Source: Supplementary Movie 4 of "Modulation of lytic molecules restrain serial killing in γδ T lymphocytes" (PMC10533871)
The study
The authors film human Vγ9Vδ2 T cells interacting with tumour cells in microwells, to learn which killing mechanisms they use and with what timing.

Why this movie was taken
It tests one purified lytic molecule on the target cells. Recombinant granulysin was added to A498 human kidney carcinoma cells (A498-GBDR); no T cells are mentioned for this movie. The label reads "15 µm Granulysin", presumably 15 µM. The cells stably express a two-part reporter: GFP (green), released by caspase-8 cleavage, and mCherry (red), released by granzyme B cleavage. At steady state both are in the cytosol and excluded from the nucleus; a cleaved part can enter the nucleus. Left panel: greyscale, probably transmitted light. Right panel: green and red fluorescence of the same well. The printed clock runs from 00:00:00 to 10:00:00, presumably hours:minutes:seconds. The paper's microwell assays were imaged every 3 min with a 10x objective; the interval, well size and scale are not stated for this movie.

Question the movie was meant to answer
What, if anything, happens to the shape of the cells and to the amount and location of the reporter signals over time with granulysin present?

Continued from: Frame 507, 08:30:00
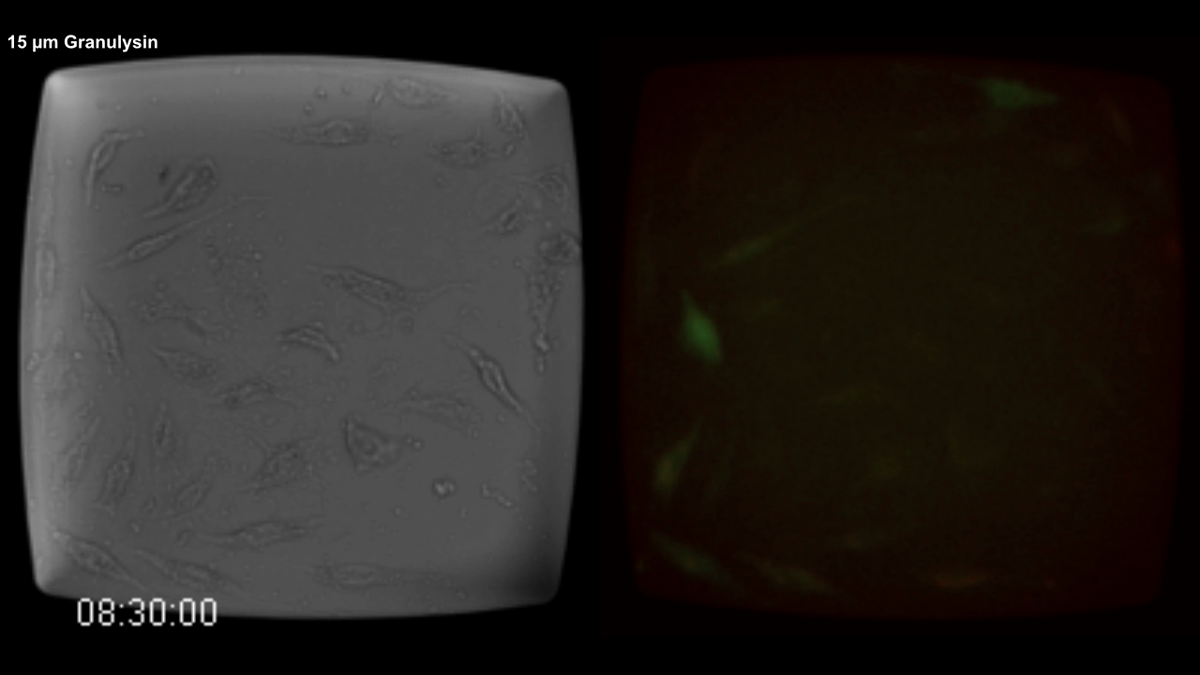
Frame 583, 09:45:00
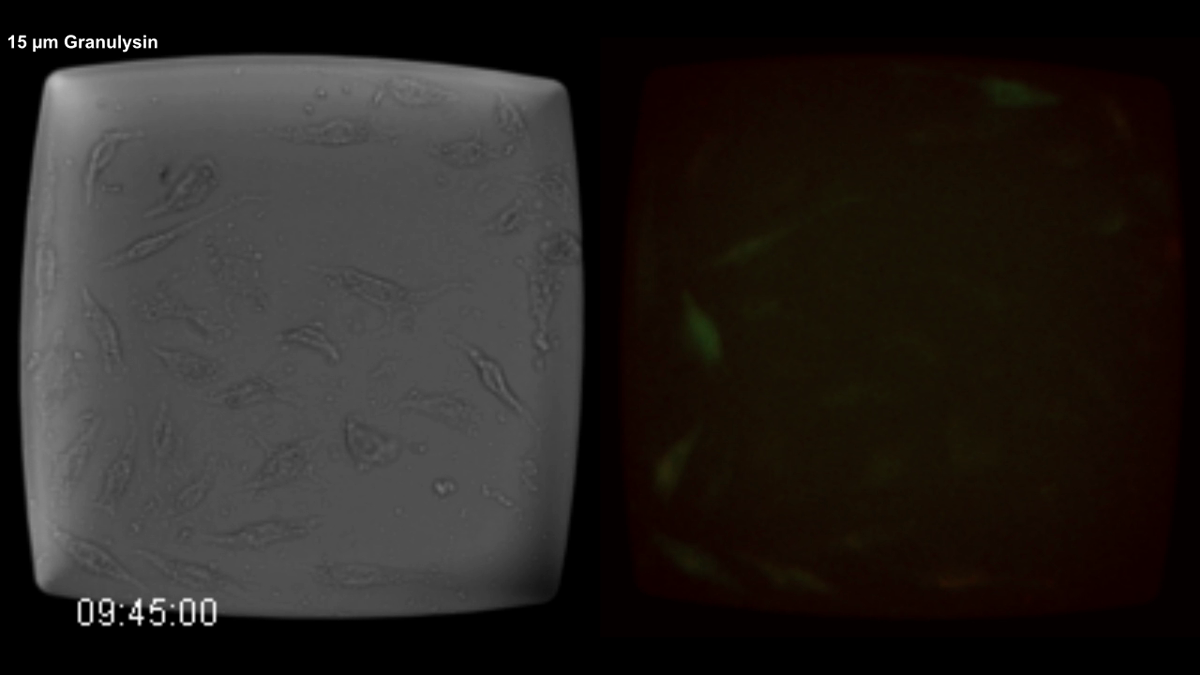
The cells are all dead, and only the last one to fail, the short spindle at the left, still changes visibly. Its GFP keeps declining slowly, until at 09:45 it is not much brighter than the upper-edge corpse, while its tapered outline stays the same. A mobile pool of GFP is probably draining away and leaving a bound or trapped remainder. Degradation or some bleaching could contribute, since the upper-edge corpse may also have dimmed slightly.

The other corpses keep their shapes and positions, even the fine trailing process of the long-tailed cell. They neither detach nor break into apoptotic bodies, so the adhesions and a probably coagulated cytoskeleton outlast the membrane barrier for hours.

Across the movie, the cells contracted within minutes but lysed mostly between about 3 and 6 hours. This delay suggests accumulating injury rather than immediate large pores, although without a vehicle control the movie alone cannot assign all of it to granulysin.

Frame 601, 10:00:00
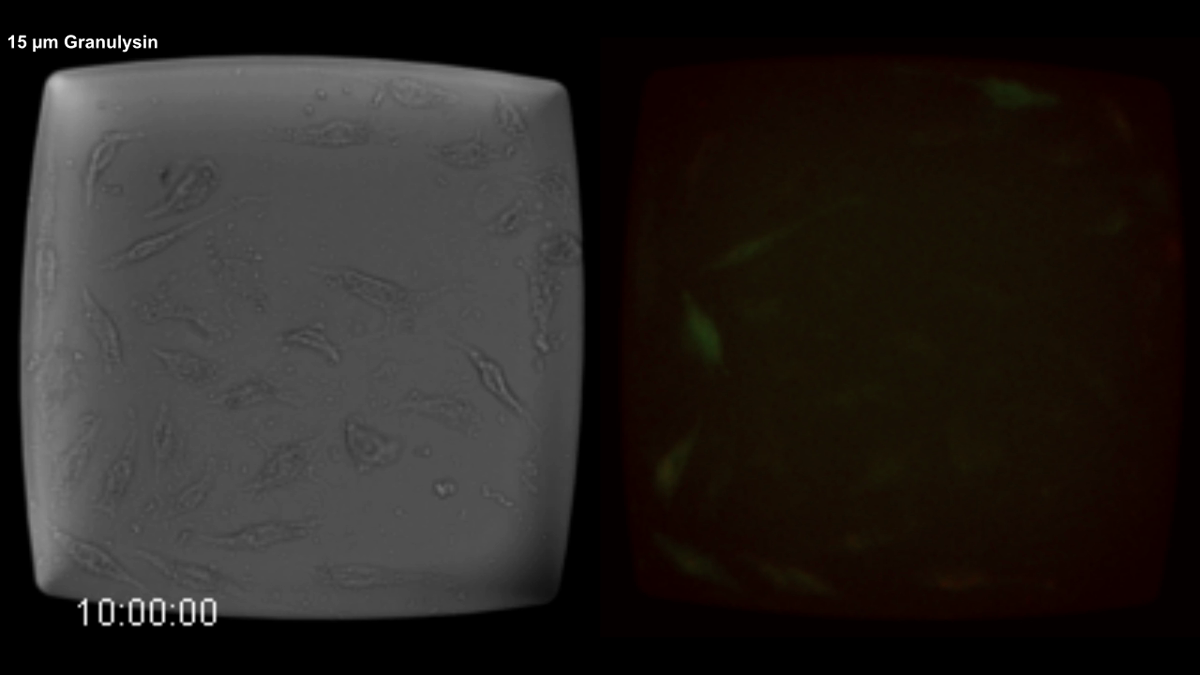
The dead cells do not visibly change over these last 15 minutes. The corpses keep their narrow, granular outlines, down to the fine process of the long-tailed cell, and none rounds up, detaches, fragments or re-spreads. This fits dead material held by adhesions and coagulated cytoplasm, with no living contractility left to reshape it.

Any further GFP loss from the short spindle at the left is now too small to separate from frame-to-frame flicker. Its mobile GFP has therefore probably drained almost completely, leaving a bound remainder or autofluorescence like that of the upper-edge corpse.

The movie thus ends with every labelled cell lysed and no T cell seen: early contraction, then GFP and mCherry entering nearly every nucleus together, then plasma-membrane failure about half an hour to four hours later. Entry of both proteins points to a failing nuclear barrier rather than caspase-8 or granzyme B acting alone. In a comparable well of the same study with T cells but no added granulysin, most target cells stay spread with dark nuclei for 16 hours, so this collective death fits granulysin being slowly lethal at this high dose, though a vehicle control is still needed.

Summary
Granulysin is a positively charged lytic protein that, in other systems, disrupts membranes, killing tumour cells at around 10 µM partly through mitochondria [PMC9369117]. Here the A498 cells failed in three steps. From about 00:12 nearly all of them retracted, and by about 01:15 most were narrow or star-shaped, anchored by spikes. GFP and mCherry brightened as the cells shrank while their total changed little, so the plasma membrane still held protein. None clearly re-spread. From about 01:48, and mostly between 02:20 and 04:00, GFP and mCherry entered the nuclei together in nearly every cell while the cells still held their reporter. Plasma-membrane lysis followed about half an hour to four hours later: 29 of 31 cells lost half their GFP between 03:00 and 06:00, some blebbing or ballooning first, others emptying within one 3-minute step. The short spindle cell leaked last, its GFP fading slowly until about 09:45. Granular corpses stayed attached to 10:00. The delay suggests accumulating injury, probably ion imbalance and a weakening cortex, rather than large pores at the outset.

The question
The movie answers this well for what happens, less so for why. With granulysin present, cells shrink (00:00 versus 00:39 to 03:12), many bleb or balloon (05:18), and all labelled cells lose most or all of their reporter, leaving attached remnants with weak residual signal (08:30, 10:00). Before lysis, both proteins move into nearly every nucleus at the same time (03:12, 04:00). GFP and mCherry are separate proteins with different cut sites, and in the paper's T-cell movies caspase-8 and granzyme B each send in mainly one of them. Joint entry therefore fits a ruptured or leaky nuclear envelope, or failed nuclear export, better than either protease alone. In a comparable well with T cells but no added granulysin, most targets stay spread with dark nuclei for 16 hours; a vehicle control would still be needed to assign every death to granulysin.

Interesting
1. The cells contract almost together but lyse hours apart. They may differ in membrane repair, ion pumping or granulysin uptake. I am confident of the timing, unsure of the cause. Calcium and voltage dyes, calcium-free medium and blocked repair, alongside vehicle, would test this.

2. The nuclear barrier fails before the plasma membrane, by over an hour in the star-shaped cell, and admits both proteins within about 3 minutes of each other. In other work, nuclear envelope leakiness early in apoptosis can arise without caspases [PMC7184752]; loss of energy for export is another candidate. I am confident of the order and of the joint entry, not the mechanism. Uncleavable reporter, a larger inert tracer, a nuclear-localized protein that should leak out, and caspase inhibitors would distinguish envelope rupture, failed export and cleavage.

3. Many dying cells lose mCherry before GFP, usually by minutes but by about 50 minutes in the short spindle, though the lower-edge cell leaves an mCherry-rich residue. Unequal binding or leakage of the two proteins, pH-dependent GFP recovery or autofluorescence could explain it. I am moderately confident of the pattern. Single-colour and unlabelled cells, a pH sensor and swapped fluorophores would help.

